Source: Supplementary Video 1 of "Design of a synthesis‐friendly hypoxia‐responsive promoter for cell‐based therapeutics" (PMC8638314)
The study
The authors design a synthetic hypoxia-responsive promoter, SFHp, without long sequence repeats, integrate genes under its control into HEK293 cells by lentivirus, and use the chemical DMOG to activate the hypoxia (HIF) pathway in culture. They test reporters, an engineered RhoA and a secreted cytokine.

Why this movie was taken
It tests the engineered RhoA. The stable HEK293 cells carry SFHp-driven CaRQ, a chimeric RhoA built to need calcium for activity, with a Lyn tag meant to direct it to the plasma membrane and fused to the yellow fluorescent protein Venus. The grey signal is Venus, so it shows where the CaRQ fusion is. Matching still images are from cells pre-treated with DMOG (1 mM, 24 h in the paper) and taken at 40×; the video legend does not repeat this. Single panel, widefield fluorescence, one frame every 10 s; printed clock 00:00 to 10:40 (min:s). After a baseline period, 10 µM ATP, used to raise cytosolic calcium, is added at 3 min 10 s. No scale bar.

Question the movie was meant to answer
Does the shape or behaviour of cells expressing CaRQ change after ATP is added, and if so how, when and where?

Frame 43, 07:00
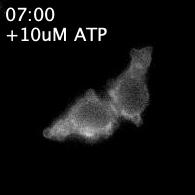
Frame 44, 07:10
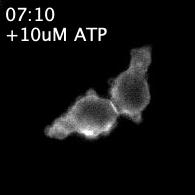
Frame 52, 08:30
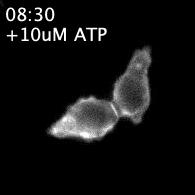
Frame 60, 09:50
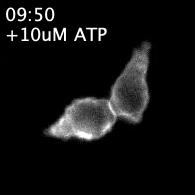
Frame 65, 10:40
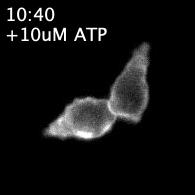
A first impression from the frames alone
Contact bows steadily into the broader cell while the narrower cell's body refills the space behind it. Seen: the contact is a straight line until about 09:40, then curves progressively into the broader cell through 10:40, with no jump in focus. Over the same frames the dim wedge between the contact and the narrower cell's rounded rim disappears as that body moves up against the contact. Known: an interface between joined cells bulges toward the side with lower pressure or cortical tension. Inference: the narrower cell stops shortening first, yet it appears to push into its neighbour. Possible causes are residual cortical tension, active re-spreading over the junction, or volume returning to a thin bridge region. The broader cell's edge at the contact looked slightly convex toward the narrower cell in parts of the baseline (about 02:20–04:10), so the curvature may have reversed sign. The brief bow at 05:30–05:40 could be an early form of the same event or a tilt effect.

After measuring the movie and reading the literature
Cell border bows into neighbour after contraction eases
In the one pair of touching cells filmed, made to contract with ATP, the border between them stayed straight during the contraction and then, as the cells recovered, curved over about 80 seconds into the broader cell while the dim gap behind it in the narrower cell closed.

One pair of cells was filmed once, so everything here is 1 of 1. The tests that would name a cause (depth stacks, tension measurement, unstimulated pairs, more pairs) cannot be run on this movie.

After ATP both cells rounded, blebbed and pulled apart except at a narrow, bright shared contact. From 07:10 to about 09:20 that contact was straight (sagitta about -0.1 px). Behind it, in the narrower cell, lay a dim wedge and then the bright rim of that cell's body.

From about 09:30 the contact bowed into the broader cell, frame after frame, to -1.97 px over a 12.5 px chord at 10:40, roughly 0.6 µm. A bow of at least 0.5 px appeared in 8 of 8 frames from 58 to 65, and in 0 of 17 baseline and 0 of 14 immediately preceding frames. It also appeared in frames 34, 35 and 40, where focus was unstable. The chord's ends moved less than 0.5 px while its middle moved 1.56 px, so this is bending rather than drift. Meanwhile the dim wedge vanished, its dip falling from 14-22% to zero. The observation is confirmed.

The cause is not. The narrower cell stopped shortening about half a minute before the broader one, as the reader said. I favour recovery of shape: the narrower cell's body spreads back over its neck and the junction conforms. Against this, the narrower cell's overall length had already stopped rising when the bow grew, and the bow began before the dip clearly shrank. A pressure imbalance is possible, but the broader cell carries more Venus per pixel, which on a simple reading predicts the opposite bow. That the cell "pushes" is undemonstrated.

Depth is the main caution. Defocused frames gave false curvature, and local sharpness at the contact fell in step with the bow while another edge sharpened. Against a pure focus effect, the contact stayed narrow and artificial blur gave only about a third of the bow. Tilt remains open.

The paper describes only blebs and projections, and Figure 3E ends at 350 s with the contact straight. Gradual bowing of a flat contact, tied to actomyosin-dependent pressure difference, is established in two-cell C. elegans embryos, and RhoA-activated doublets are known. What remains new is the setting: a single example during recovery from engineered RhoA contraction.

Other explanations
1. Pressure or tension imbalance (about 22% as the main cause; compatible with the first). For: direction of bow; the broader cell is still lengthening during it (71.3 to 73.2 px, frames 59-65); a smaller bubble bulges into a larger one. Against: Venus per pixel is higher in the broader cell (about 120 v 80), so a simple more-CaRQ-more-tension rule predicts the opposite bow. Untested: no tension, pressure or volume data.

2. Tilt, or the focal plane sliding along a contact curved in depth (about 18%). For: single widefield plane; defocused frames 1 and 8 gave false sagittas of -1.76 and +0.85 px; contact-region sharpness fell from 163 to 116 over frames 57-65 and tracks the bow closely (rho 0.98), while the broader cell's lower edge sharpened (52 to 61, rho -0.97). Those correlations are between steady trends and cannot tell cause from effect, but they speak for this rival. Against: whole-frame sharpness is steady; contact half-width stays 1.5-2 px; blurring straight frames 53-56 up to sigma 2.5 px gave -0.45 to -0.69 px. Sigma 3 gave -0.83 to -8.08 px, an unstable fit. Blur is only a proxy for tilt.

3. Ordinary junction fluctuation or migration unrelated to ATP (about 5%). For: the contact's position and slight curvature wander before ATP. Against: 0 of 17 in-focus baseline frames bow this way by 0.5 px. No unstimulated pair, and the baseline is only 3 min.

4. Drift, splice, bleaching, saturation: rejected. Ends and middle of the chord move differently, no jump after frame 44 and mean signal steady; the contact itself peaks near 200-216.

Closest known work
NEAREST, OPENED: PMC3254656 (passages). In two-cell C. elegans embryos (n = 20) the contact starts flat, gradually bows from AB into P1 to 3.4 µm at 8 min, then flattens; fusion flow tied curvature to pressure difference, dependent on actomyosin; homogeneous-tension simulation gave the opposite bow. Same: a flat contact bows gradually between two joined cells. Differs: eggshell-confined, unstimulated, the larger cell pushes, cause tested. Left as new: only the setting, one cultured HEK293 pair during recovery from ATP/CaRQ contraction, with the bow into the broader cell.

OPENED: PMC10511242 (passages): optogenetic RhoA in half of an epithelial doublet, traction, outer contour, active coupling. Same: transient RhoA activation in a joined pair. Differs: micropatterned; no bowing of the inner junction in the passages read.

ABSTRACT ONLY: PMC10703677 and PMC4055627 (force inference from cell shape); PMC6283991 (curved interfaces in unequal droplet pairs).

Ten searches of open titles and abstracts found no contact curvature after CaRQ or during re-spreading; this is not proof of absence.

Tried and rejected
Ridge trace by dynamic programming: too stiff, jumped to the narrower cell's rim; discarded. First curve fit: starting simplex returned many exact zeros; redone and checked on synthetic contacts. Rotation, translation or zippering only: rejected, because the chord's ends hold still while the middle moves. Bow at 05:30-05:40 as an early form: not accepted, focus changed there. Baseline sign reversal: within scatter and already lost by frames 26-33. Simple blur as the whole cause: gave about a third of the bow before the fit failed; tilt in depth is not excluded.

